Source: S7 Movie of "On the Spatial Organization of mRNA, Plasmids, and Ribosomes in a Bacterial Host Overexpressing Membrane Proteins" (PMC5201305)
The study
The authors use fluorescence microscopy of single Lactococcus lactis cells to follow where the mRNAs of overexpressed membrane and cytoplasmic proteins are, and how this relates to protein production and growth.

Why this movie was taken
It is one of several live time-lapse movies of cells made to express PS1Δ9, a human membrane protein (presenilin 1 lacking exon 9) known to be poorly produced in this host. The mRNA carries 12 MS2 binding sites and is labelled by MS2 coat protein fused to GFP (strain LG010); both are driven by the nisin-inducible nisA promoter. Cells were induced with nisin in liquid culture, then moved to an agarose pad with growth medium lacking nisin. Widefield imaging. Left: fluorescence, apparently MS2-GFP; right: apparently phase contrast of the same field (panels are not labelled). The printed clock runs from 0 to 168 min; 22 frames, so about 8 min apart. Scale bar 2 µm.

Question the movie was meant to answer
Once the inducer is absent, what happens over time to the labelled mRNA signal and to the growth and division of the cells?

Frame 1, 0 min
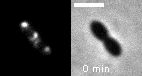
This is a *Lactococcus lactis* cell late in division: its two ovoid halves, each about 1.5 µm long, are joined at a deep mid-cell constriction where the septum is being built. Whether the cytoplasms are already separated cannot be told from phase contrast.

In this expression system, nisin is sensed by the kinase NisK, which activates the regulator NisR to switch on the nisA promoter. The cell then makes PS1Δ9 mRNA and MS2-GFP, which binds the hairpins in that mRNA. Ribosomes normally translate such a message while the nascent membrane protein is inserted, but PS1Δ9 is produced poorly, so message may accumulate without much product. With nisin gone from the pad, new transcription should fade, testing whether the labelled mRNA persists and whether the burdened cell can grow.

At the start, the cell still carries the products of induction. MS2-GFP is concentrated at both outer poles, more strongly in one half, and near the constriction, with weaker patches beside it. Poles and division sites are usually DNA-poor, so large mRNA–MS2-GFP complexes are probably excluded there by the nucleoids. Still, a focus alone cannot distinguish intact mRNA from mRNA fragments or clustered coat protein. One frame cannot show whether the cell is growing or arrested.

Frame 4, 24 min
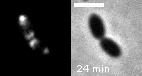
The cell is finishing division and its daughters are growing, so carrying the PS1Δ9 load has not arrested them. Within the first 8 min the constriction sharpened and the halves hinged into a bend, then stayed joined at a narrow contact. Splitting of the septal peptidoglycan probably let them pivot; in *L. lactis* the hydrolase AcmA contributes to this cell separation (PMC3738550). Each daughter then lengthened steadily to about 1.7 µm, so combined length rose by roughly 15% in 24 min, slow for this species in rich medium.

Visible MS2-GFP has not merely persisted but risen, by about a quarter, although the inducer is gone. The mid-cell signal has resolved into two patches flanking the septum, giving each daughter label at its old and new poles. This fits exclusion by the nucleoids and inheritance through division. The less-labelled daughter's new-pole patch brightened as its old pole dimmed, but it gained more than twice what the old pole lost. Redistribution alone therefore cannot explain the rise. GFP maturation, residual synthesis or condensing of haze too faint to show could add to it, as could focus. Persistence still does not prove that the mRNA is intact.

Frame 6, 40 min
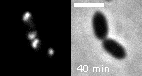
The daughters are still growing slowly and symmetrically. Each lengthened from about 1.7 to 1.9 µm, roughly 11% in 16 min, and stays smoothly ovoid with no sign of its own division constriction. The pair also bent further at its narrow contact, so the cell walls are probably still splitting or flexing there.

MS2-GFP has not faded; summed over both cells it has crept up a little further. It remains at all four poles, with no new focus at either daughter's middle. At 32 min the label beside the septum formed short, lobed bands across each new pole, which became more compact by 40 min, as if complexes were shifting within DNA-poor caps. The less-labelled daughter accounts for the rise: both its poles brightened, the old one by about 70%, so this is a net gain rather than an exchange between poles. Late GFP maturation, residual synthesis or tighter clustering could explain the rise, as could focus, while saturation of the brightest foci hides part of the change in its sister. Stable clusters would persist this way even if the PS1Δ9 coding sequence were degraded.

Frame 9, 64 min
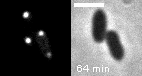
The daughters have finished separating. They held their hinged contact through 56 min, then by 64 min their new poles had slipped apart and the cells lay partly side by side. The last wall link between them probably broke, releasing strain built up by growth against the agarose. Both kept elongating, to about 2.1–2.2 µm, roughly 13% in 24 min and much the earlier pace, with no new constriction yet.

The MS2-GFP label is condensing. The lobed bands at the new poles tightened into round foci, first in the less-labelled daughter (56 min), then in its sister by 64 min, whose old-pole patch also rounded up. Small complexes are probably coalescing in the DNA-poor caps, which supports clustering over simple fading.

The less-labelled daughter's old-pole focus brightened until 56 min, then dimmed as weak haze appeared along its body. Some coat protein may have been released, perhaps as its mRNA decayed, but one frame cannot exclude a focus change.

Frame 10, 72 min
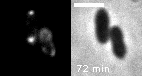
The less-labelled daughter's mRNA–MS2-GFP clusters are coming apart, but their label has not left the cell. Its compact new-pole focus has become a broad, dim patch filling most of that half, and its old-pole label is now thin patches along the cell edges around a dark interior, possibly the nucleoid. The spread label adds up to at least as much as the visible foci did 8 min earlier, though their saturated peaks hide the exact balance, so this is loosening rather than destruction of MS2-GFP. Defocus alone explains it poorly, because the patch lies well inside the pole and the sister's foci are still compact. Decay of the mRNA could be loosening the complexes, but fully free MS2-GFP would spread through the cell in seconds. Much of the label is therefore probably still in slow-moving complexes. The condensation I described earlier was not a stable end state.

The sister's old-pole focus holds about half its earlier label, while its new-pole focus is still bright and slightly broader, perhaps an early stage of the same loosening.

Both daughters keep elongating, to about 2.1–2.2 µm, and are sliding further past each other. The less-labelled one now has a shallow mid-cell waist, about a fifth narrower than its halves, so it is starting to divide.

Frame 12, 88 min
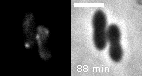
The sister cell's mRNA–MS2-GFP clusters are now dispersing too, while both cells elongate somewhat faster and start a new division. By 80 min the sister's old-pole focus had moved inward within a halo, and by 88 min only weak haze fills that half. Its new-pole focus nearly vanished at 80 min but is compact again at 88 min. Its old half gained label as the new pole lost it and then gave it up again, while the cell's total fell only gently, so complexes probably move between the still-connected halves or fall apart and reassemble. The less-labelled daughter keeps broad, dim label with small shifting foci at its edges, and a strand passes its waist.

Dispersal is so far mostly redistribution: the two cells together have lost only about a tenth of their visible label in 16 min. Decay of the tagged mRNA without resupply probably loosens the clusters, but the coat protein is still there; dilution and bleaching could make it dimmer but would not spread it.

Both cells lengthened about 15% in 16 min, to roughly 2.4–2.6 µm. The less-labelled daughter's waist is now a true mid-cell constriction, while its sister's is only beginning. Relief from the expression burden is plausible, but timing alone does not prove it.

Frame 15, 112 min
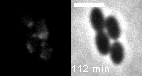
The less-labelled daughter has completed a second division, with its sister close behind. The first cell's neck narrowed through 104 min, and by 112 min a clear gap separates its two ovoid halves, at least at this resolution. The sister's constriction has deepened but its halves remain joined, so division timing differs within this pair. Summed cell length rose about 20% in 24 min, sustaining the faster growth. Each half measures roughly 1.4–1.65 µm, close to the starting size, so a full cycle took about 100 min.

The label is now truly being lost, not only spread: the family's summed MS2-GFP fell by about 30% in 24 min. Growth dilutes the label in each cell but does not by itself lower the family total, so breakdown of the fusion or bleaching probably contributes, along with haze too thin to be displayed. The remaining mRNA–MS2-GFP complexes are dim and mobile. The sister's compact focus left its pole, and a similar one sat at its constriction at 96 min, about 1 µm away. That could be one drifting cluster or loss and reassembly. Small foci appeared at 104 min, then gave way to weak patches in all four cells, brightest at a new pole. Dispersal is therefore not strictly one-way.

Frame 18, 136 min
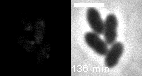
All four granddaughter cells keep growing while losing most of their remaining MS2-GFP signal. Each lengthened from about 1.4–1.65 to 1.65–1.9 µm, close to 20% in 24 min, with no clear new constriction yet. The sister's halves, still joined at 112 min, thinned to a narrow contact by 120 min and then hinged outward, so its second division is essentially complete too. As after the first division, the walls probably split except at one flexible point, folding the family into a zigzag.

The brightest cell's new-pole patch lasted through 120 min, spread toward mid-cell by 128 min, and became faint haze along the whole cell by 136 min. That loss of polar restriction fits mRNA–MS2-GFP complexes breaking down without resupply. The other cells keep only weak specks and small patches. The family's summed signal halved in this interval, and growth alone lowers brightness per cell rather than that sum. Proteolysis or bleaching therefore probably adds to it, and haze falling below the displayed range exaggerates it; a slight focus drift, suggested by the paler phase image, may too.

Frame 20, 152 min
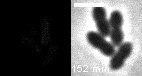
The granddaughters are entering a third division round while their mRNA–MS2-GFP label fades to weak haze. The cells measurable end to end reached roughly 2.0–2.3 µm, about 17–22% longer in 16 min, so growth has not slowed; the fourth runs partly out of view. The brightest cell had a faint waist by 144 min and a clear mid-cell constriction by 152 min, while the others show shallower waists. This comes about an hour after the previous constrictions formed, a shorter cycle than the first of about 100 min and consistent with relief from induction burden.

The brightest cell kept patchy label at 144 min, and a neighbour a weak old-pole patch, but by 152 min only haze runs along the cells, without obvious polar enrichment. The most labelled cell constricts first, so this residual label is not visibly delaying division. The family's summed signal halved again. The phase image has darkened again while MS2-GFP kept falling, making the focus drift I suggested an unlikely main cause. RNA decay probably broke up the complexes, and proteolysis or bleaching, with dilution lowering each cell's share, probably explains the fading.

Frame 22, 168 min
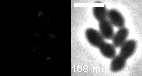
The third division round now reaches the whole family, and growth continues at the faster pace. The brightest cell's neck thinned to a narrow contact by 160 min. By 168 min its daughters, each about 1.4 µm long, had pivoted into a sharp bend, probably through the same uneven wall splitting as before. The other three cells have gone from shallow waists to clear mid-cell constrictions, and the two measurable ones lengthened about 15–20% in 16 min. This first separation came about 50 min after the previous one in its lineage, roughly half the earlier cycle. Growth has not doubled in speed, though: this cell also divided shorter than its parent, at about 2.5 rather than 2.9 µm, so earlier division contributes.

MS2-GFP remains barely above noise, and its sum has halved once more. Faint compact spots still appear against this, at 168 min at the old pole of one new daughter and near a neighbour's constriction, so a few complexes may persist or reassemble. Overall, labelled complexes are dispersed and then lost without inducer as growth recovers, consistent with mRNA decay followed by dilution and loss of the coat protein. The movie links the two in time but does not prove that losing the mRNA caused the recovery.

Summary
A *Lactococcus lactis* cell that had been expressing PS1Δ9 mRNA and MS2-GFP was followed without nisin. Complexes of the two probably collect where the nucleoid leaves room. At 0 min MS2-GFP sat at the outer poles and beside the constriction, and both daughters inherited it. It stayed polar while they grew slowly, roughly 15% in the first 24 min; its visible total even rose by about 30% until 40 min, and it tightened into round foci by 56–64 min.

From 72 min the clusters loosened unevenly, first in the initially less-labelled daughter, then in its sister. At first the label only spread: about 90% of its 72 min sum was still there at 88 min. After that it roughly halved every 16–24 min or so from 112 min. Four cells were present by about 120 min with weak label, and little was left by 136–152 min. By 168 min one had divided again and the other three were constricted. Summed cell length doubled in about 125 min at first and about 80 min later (about 90–100 min judged by area). The cycle shortened from about 100 to about 50 min in the quickest lineage, partly because its last division came at a shorter length. Fading of nisA transcription and mRNA decay probably loosened the complexes; dilution per cell, protein turnover and bleaching then dimmed the label.

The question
The movie answers this partly. What happens is clear: polar MS2-GFP persists for about an hour (0, 40 and 64 min), disperses (72–88 min) and is barely above noise by 152–168 min. Meanwhile, the cells never stop growing, then gradually speed up (from 72–88 min) and complete further divisions (112–168 min).

Why it happens is not settled. MS2-GFP reports its binding sites or clustered coat protein, not intact PS1Δ9 message; retained MS2-labelled decay fragments have been a concern in bacteria (PMC6913125). The study's other movies help. PS1Δ9 cells that kept their clusters (S5) barely grew in over 300 min. They still showed about half their signal at 168 min, against under a tenth here, so bleaching alone is an unlikely explanation unless exposures differed. In S6 clusters dispersed only after about 250 min, and growth sped up then. That favours a link between dispersal and recovery over simple adaptation to the pad. PS1Δ9 expression is known to slow growth, and raising the envelope-stress system CesSR eases this (PMC3139573). However, BcaP-expressing cells (S8) also grew faster with time, and all these are few families. Which change causes the other remains open.

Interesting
1. The complexes condensed before dispersing (40–64, then 72 min), and S6 shows the same order later. Small complexes may fuse in DNA-poor caps until mRNA decay dissolves them. I am fairly sure of the sequence, less of the cause, since saturated foci hide part of the balance. Z-stacks, two-probe RNA FISH for the coding and MS2 regions, and rifampicin would test it.

2. Inherited label did not simply set division order. The initially less-labelled daughter dispersed its clusters and divided first, yet its brighter descendant constricted first in the next round (152 min). Cluster state, or active translation, may matter more than amount; in S6 the cells elongated after dispersal without dividing, so losing clusters does not by itself restore division. I have low confidence from so few lineages; tracking many families with MS2-GFP and a PS1Δ9 protein reporter would test it.

3. Sisters repeatedly stayed joined at one point and hinged (40, 136, 168 min), suggesting uneven septal splitting. BcaP-expressing cells hinge too, so it is not special to PS1Δ9. I am fairly sure of the pivoting, unsure of its mechanism. Wall-labelling dyes in induced, uninduced and *acmA*-mutant cells would tell.

